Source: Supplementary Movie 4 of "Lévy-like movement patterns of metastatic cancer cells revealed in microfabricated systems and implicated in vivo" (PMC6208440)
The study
The authors film single cancer cells on narrow adhesive lines, where a cell can only move one way or the other, and compare the movement statistics of lines with high and low metastatic potential from prostate cancer, breast cancer and melanoma.

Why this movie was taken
It is the untreated example of PC-3, the prostate line classed here as non-metastatic, to set beside its metastatic variant PC-3M. No fluorescent marker is described; the methods give phase contrast with a 10x objective. The bright horizontal stripe is the transparent track etched in gold on glass, 20 µm wide and coated with laminin or laminin 5; the dark areas are gold treated to resist cell adhesion. Only tracks holding one cell were analysed. The methods give 3 min between images and the caption 16 h in total, but 212 frames at 3 min is about 10.6 h, so timing is uncertain. Identified by file order; no printed label or clock is seen in the two frames checked.

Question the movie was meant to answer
How does a PC-3 cell move along the track over time, and how often does it change direction?

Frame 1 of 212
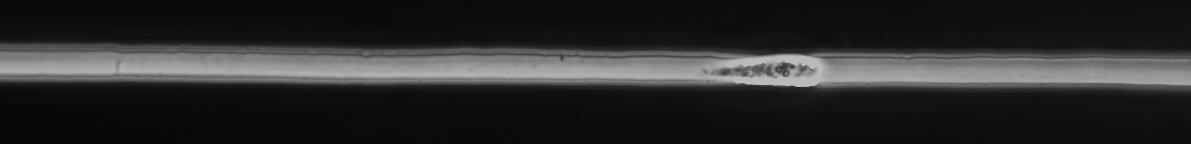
A single PC-3 prostate cancer cell sits on a laminin track that leaves it only two directions of travel. Integrins probably bind the laminin and couple it to the actin cytoskeleton. In crawling cells generally, Rac-driven actin polymerization pushes out a lamellipodium at the front, while RhoA and myosin II contract the rear and peel its adhesions away. Since the flanking gold resists adhesion, a turn cannot be gradual: the cell must dismantle one front and build another at its opposite end. The movie therefore tests how long PC-3 keeps one polarity, how far each run carries it, and how often it reverses, as the less metastatic counterpart to PC-3M.

At the start the cell is attached and already asymmetric, stretched to about three and a half track widths (roughly 70 µm), with one broad, blunt end and one drawn out to a narrow, faintly ragged tip. The narrow end could be a leading process or a retracting tail, and one frame cannot show which. Dark granules and a tight cluster of small ring-like bodies fill its middle. These are probably vesicles or vacuoles around the nucleus, or possibly nucleoli inside it, since the nuclear outline is not clear. The strong phase halo suggests a fairly thick body and may hide a thin lamellipodium.

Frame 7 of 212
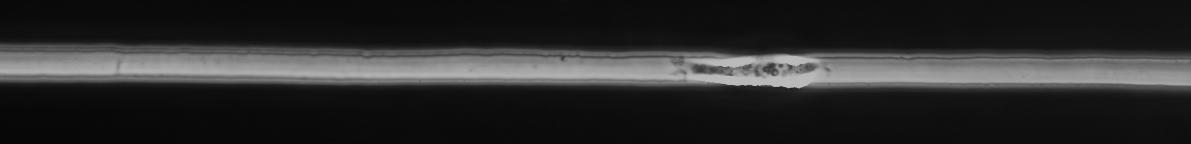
The cell starts to crawl with its narrow end in front, then stalls as a second front opens at the opposite end. The narrow end is therefore an advancing protrusion and the blunt end the rear. Over the first three intervals the narrow tip spreads forward into a ragged, forked edge while the blunt end draws in by several micrometres, and the ring-like bodies ride the same way, about 6 µm in all.

By frame 5 a small dark protrusion appears at the former rear, and it persists and lengthens through frame 7. The ring-like bodies almost stop at about the same time although the first tip still creeps outward, so the cell lengthens to roughly 95 µm. Probably Rac-driven actin assembly is now active at both ends, and opposing traction holds the body in place. Rear contraction may have relaxed there, letting the new front form. This is not yet a reversal, since neither end has won.

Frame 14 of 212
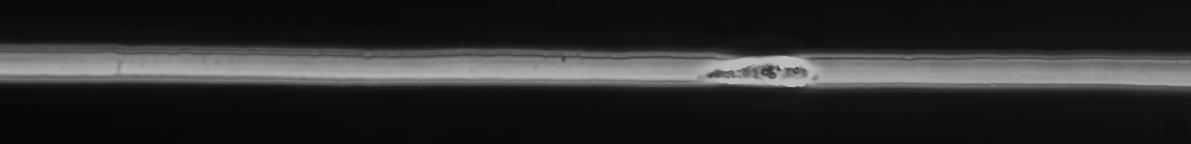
The cell loses its leading protrusion and then starts rebuilding on the same side, so this is a failed step and not a reversal. The second front at the opposite end has withdrawn by frame 8, and only a small tag shows there in frames 9–10 before it too is gone. Meanwhile the first process narrows into a thin strand. By frame 9 that process has lost its forked edge, and by frame 11 it has pulled back about 25 µm, leaving the cell compact at roughly 60 µm long. The ring-like bodies creep only about 2 µm, still toward the first-run side, so the cell body remains anchored and mainly the protrusion is lost.

The thinning followed by fast shortening suggests tension: myosin II probably pulled on the process until its young laminin adhesions let go. Reduced Rac activity at the tip could also have weakened it.

From frame 12 the same end sends out a small new protrusion, which lengthens through frame 14, perhaps because polarity cues remain there. A tiny one reappears opposite in frame 14, so direction is still undecided.

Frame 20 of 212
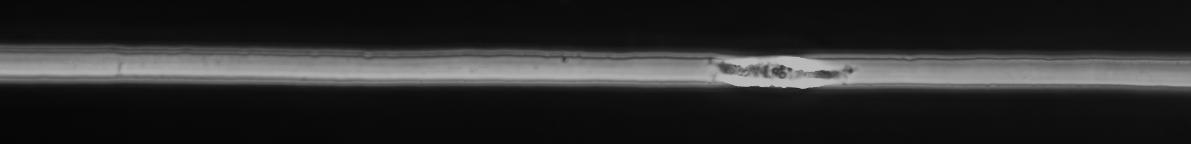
The cell drops its rebuilt leading process and its body shifts the opposite way, the first sign of a reversal, though both ends are protruding again by the end. The tapered process pulls in by about 15 µm by frame 16, leaving a blunt edge, while the tiny protrusion opposite grows steadily, reaching about 20 µm further by frame 20. The ring-like bodies follow it by about 6 µm, roughly undoing the first run. Retraction and protrusion overlap, so Rac activity probably shifted to the new front as myosin II contracted the old one, though no marker shows this.

From frame 17 the blunt end re-extends, with thin material reaching out at both track edges, perhaps a flat lamellipodium whose middle is hidden in the halo. As it spreads, the body slows and the cell stretches to about 90 µm, resembling the earlier tug-of-war. Polarity is therefore still unstable: this is a short back-step, and a sustained reversal is not yet established.

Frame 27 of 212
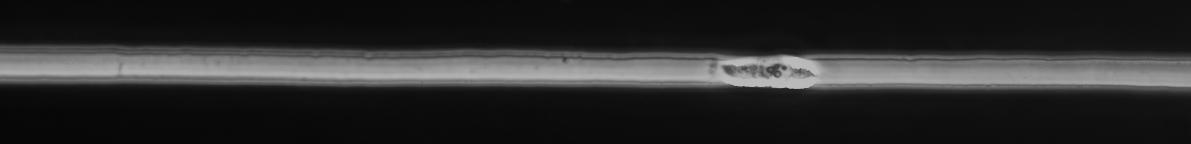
The tug-of-war ends with neither front winning: both protrusions collapse, then both regrow and only one survives. From frame 21 to 23 the cell pulls in at both ends, shortening from about 85 to 45 µm, while the ring-like bodies stay nearly still. Such balanced shortening suggests a cell-wide rise in RhoA and myosin II contraction, although weakening laminin adhesions at both ends could look similar.

By frame 25 both ends are extending again, and the cell is close to its earlier length by frame 26. The process on the back-step side tapers to a thin strand, then withdraws about 20 µm within a single interval. The ring-like bodies shift 2–3 µm toward the surviving protrusion, at the end that led the first run. The body was probably under tension and moved when the opposing adhesions let go.

The earlier back-step therefore did not become a sustained reversal. The original side is now favoured, but so far the cell has mostly changed length with little net travel.

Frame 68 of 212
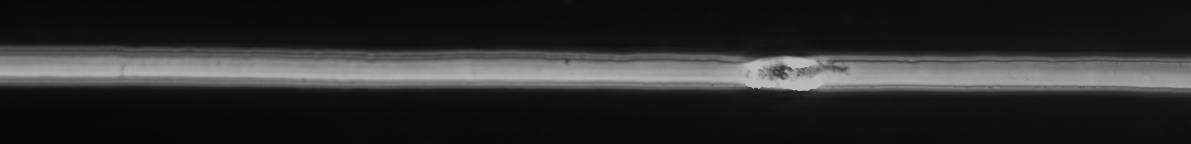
The cell collapses at both ends once more, then makes true reversals: its body follows a front one way, then the other, and a third run is starting. Through frame 33 the first-run process and a thin one opposite lengthen together until the cell spans about 100 µm, yet the body hardly moves. Both then recoil by nearly 20 µm within one interval (frame 34), much like the earlier balanced collapse, and the first-run end goes on drawing in until it is a blunt rear by frame 37.

A new protrusion now leads on the back-step side, and the ring-like bodies follow it about 16 µm by frame 51. This front is unstable, thinning to a strand that is lost by frame 48 and regrowing by frame 52, when the opposite end also extends. By frame 54 the leading process is gone, leaving a blunt rear. The opposite process lengthens past frame 61, and the body returns about 18 µm by frame 65. That process collapses at frame 64 as a thin one emerges at the other end, and the body follows it by about 5 µm by frame 68.

Probably Rac activity switches ends as myosin II-driven retraction removes the losing front, with polarity too short-lived for long runs. Net travel since frame 27 is only about 2 µm.

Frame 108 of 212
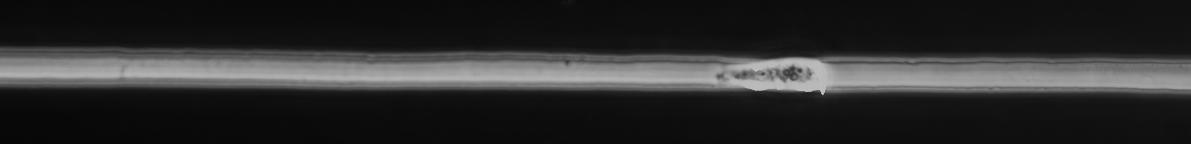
The cell keeps shuttling within about one body length, because each front pulls the body only briefly before collapsing. The ring-like bodies move about 11 µm toward the back-step side by frame 78 and hold there as that front starts to shorten and a long process grows from the other end. By frame 85 the old front is gone, and the body returns by about 12 µm by frame 89 as a fork-tipped process forms opposite. From frame 89 to 101 the body reverses again and advances about 15 µm, the longest run here, as the first-run end withdraws to a blunt rear.

This run ends much like the earlier tug-of-war. By frame 105 the rear has re-extended, stretching the cell to about 100 µm, and the body stops and begins to slip although the thin leading process still lengthens. That process then recoils by about 30 µm in a single interval (frames 106–107), and by frame 108 the body has slipped back about 5 µm more toward the surviving front. Probably the second front adds opposing traction until the weaker adhesions fail under myosin II tension; so fast a loss looks more like the release of a stretched strand than slow disassembly.

That makes three reversals since about frame 78, with only about 7 µm net travel since frame 68.

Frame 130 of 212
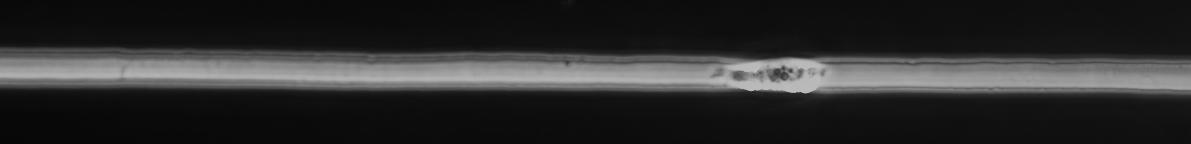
The cell stays in its shuttling state, and its body makes two more reversals. The slip seen at frame 108 grows into a run: the first-run process extends as a thin strand by frame 115, and the ring-like bodies follow it by about 8 µm while the opposite end turns blunt. By frame 119 that strand has pulled in about 30 µm and a new process has formed at the back-step end. The body then moves about 11 µm that way, mostly before frame 123. It slows as the rear re-extends by frame 126, and by frame 130 the fork-tipped leading strand has collapsed by about 30 µm and the body has returned about 9 µm.

Again a front thins to a strand and is lost near its greatest length. Probably it is too weakly anchored to laminin to resist myosin II tension, while a competing Rac-driven front opens behind. Net travel is only about 6 µm toward the first-run side.

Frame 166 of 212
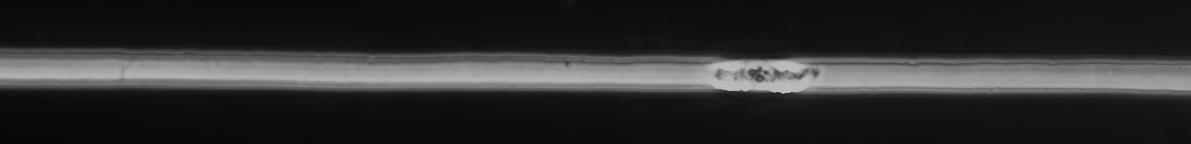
The cell keeps switching polarity, but its runs no longer cancel as well, leaving it about 15 µm further toward the first-run side. The ring-like bodies are about 11 µm that way by frame 138, with both ends protruding. By frame 143 the first-run process has withdrawn about 30 µm, and the body then creeps back about 10 µm by frame 153 behind a long back-step process.

This process thins to a strand, and the cell reaches about 100 µm at frame 150 as the first-run end re-extends. The strand collapses by about 45 µm between frames 150 and 156, leaving a blunt rear. The first-run process recoils too, by about 13 µm between frames 153 and 154, so the cell briefly shortens at both ends to roughly half its stretched length. Only the first-run end then regrows, and the body runs about 16 µm toward it by frame 163. That front has withdrawn by frame 166 while the other end regrows, so two reversals are clear and the roughly 2 µm return only hints at a third.

This again fits myosin II tension detaching an overstretched front once a rival pulls, though the brief loss of both fronts suggests contraction can rise across the whole cell. The net shift may be chance imbalance between short runs, and does not show lasting polarity.

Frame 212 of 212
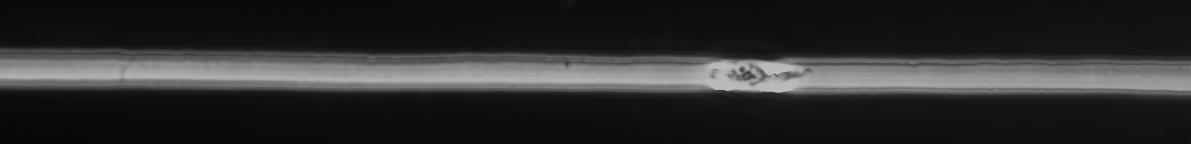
The cell ends the movie still shuttling, with three clear reversals and a fourth beginning. The return hinted at in frame 166 becomes a real run: the first-run end shrinks to a blunt rear by frame 168, and the ring-like bodies move about 10 µm toward the back-step side by frame 174. That leading process is lost by frame 176, and the body runs about 17 µm the other way by frame 186 behind a thin strand.

By frame 187 that strand has pulled in about 20 µm, and the body moves about 9 µm toward the back-step process by frame 196. That process then collapses to a blunt rear by frame 199, and the body returns about 12 µm by frame 206, mostly before frame 202. The rear regrows, the leading strand is lost again by frame 209, and the body creeps back about 3 µm.

The repeated order supports a rival front plus myosin II tension breaking weak laminin adhesions, though neither force nor adhesion is visible. Runs here last only about 10–12 frames. The turning points on both sides have now moved toward the first-run side for several cycles, and the net shift has favoured it for three intervals (about 5, 15 and 7 µm). A weak bias is therefore possible, but one cell cannot separate that from chance.

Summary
This PC-3 cell repeatedly switches polarity on a laminin track that allows only two directions, so it shuttles in place with little travel. At 3 min per frame, it first advances about 6 µm, then stalls as a second front opens behind (frames 1–7, 0–0.3 h). Failed protrusions and tugs-of-war follow, and at frames 21–23 (about 1 h) and 33–34 (1.6 h) both ends collapse together. From about frame 37 (1.8 h) to the end (10.6 h), a usual cycle recurs: one process leads and thins to a strand, the opposite end re-extends and the body slows, then the strand collapses and the body follows the survivor. Runs carry the ring-like bodies about 9–21 µm. The final position is only about 24 µm toward the first-run side, nearly all gained after about frame 125 (6.2 h), when the turning points on both sides start to shift that way. Probably Rac-driven actin assembly builds the rival fronts, while myosin II tension pulls the weaker one off its laminin adhesions; none of these was labelled. If the movie lasts 16 h, these times lengthen by about half.

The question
The movie answers this clearly for this cell, but only partly for PC-3 as a line. The cell moves in short back-and-forth runs, and its body stays within about 36 µm of track, less than half its usual stretched length. Counting body movement and not protrusion alone, I see 13 clear reversals from frame 51 to 196, and a fourteenth beginning at frame 206. That is one per 12 frames (about 36 min, or 55 min if the movie lasts 16 h). The count is the same for any distance threshold from about 4 to 8 µm, except that the unfinished last turn is small. The PC-3M cell in the authors' matching movie looks quite different: it turns too, but one of its runs carries it several hundred micrometres. One cell of each line cannot show whether this relates to metastatic potential.

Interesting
First, a front often fails near its greatest length, usually after the opposite end re-extends (frames 105–108, 126–130, 150–156), although at frames 64 and 118 the rival appears only as the old front goes. Tension between the ends may decide direction. On 1D lanes in other work, long-lasting protrusions at the rear make reversal more likely (PMC11062138). I am fairly sure of the order, less of the cause. Traction force microscopy with labelled paxillin, and partial myosin II inhibition, could test this.

Second, the shuttling is strikingly regular. The body reaches its back-step limit at frames 51, 78, 101, 125, 151, 174 and 196, about 24 frames apart (roughly 1.2 h, or 1.8 h if the movie lasts 16 h), and its first-run limit midway between. Purely random turns would give more uneven runs, so a cell-scale oscillator is likely. Melanoma cells on patterned fibronectin can also oscillate between opposite lamellipodia, which a Rac–Rho–matrix feedback model reproduces (PMC5436877). The cause here could instead be mechanical: the time needed to grow, overstretch and lose a front. Confidence is high for the rhythm in this cell, low for its cause and for other PC-3 cells. Autocorrelation across many cells, with Rac and RhoA biosensors, would test it.

Third, both ends collapsed together at least three times (frames 21–23, 33–34 and 153–155), the first two while the body stayed nearly still. This could be a cell-wide contraction pulse or shared loss of adhesion. Calcium and RhoA reporters with adhesion imaging could separate these.

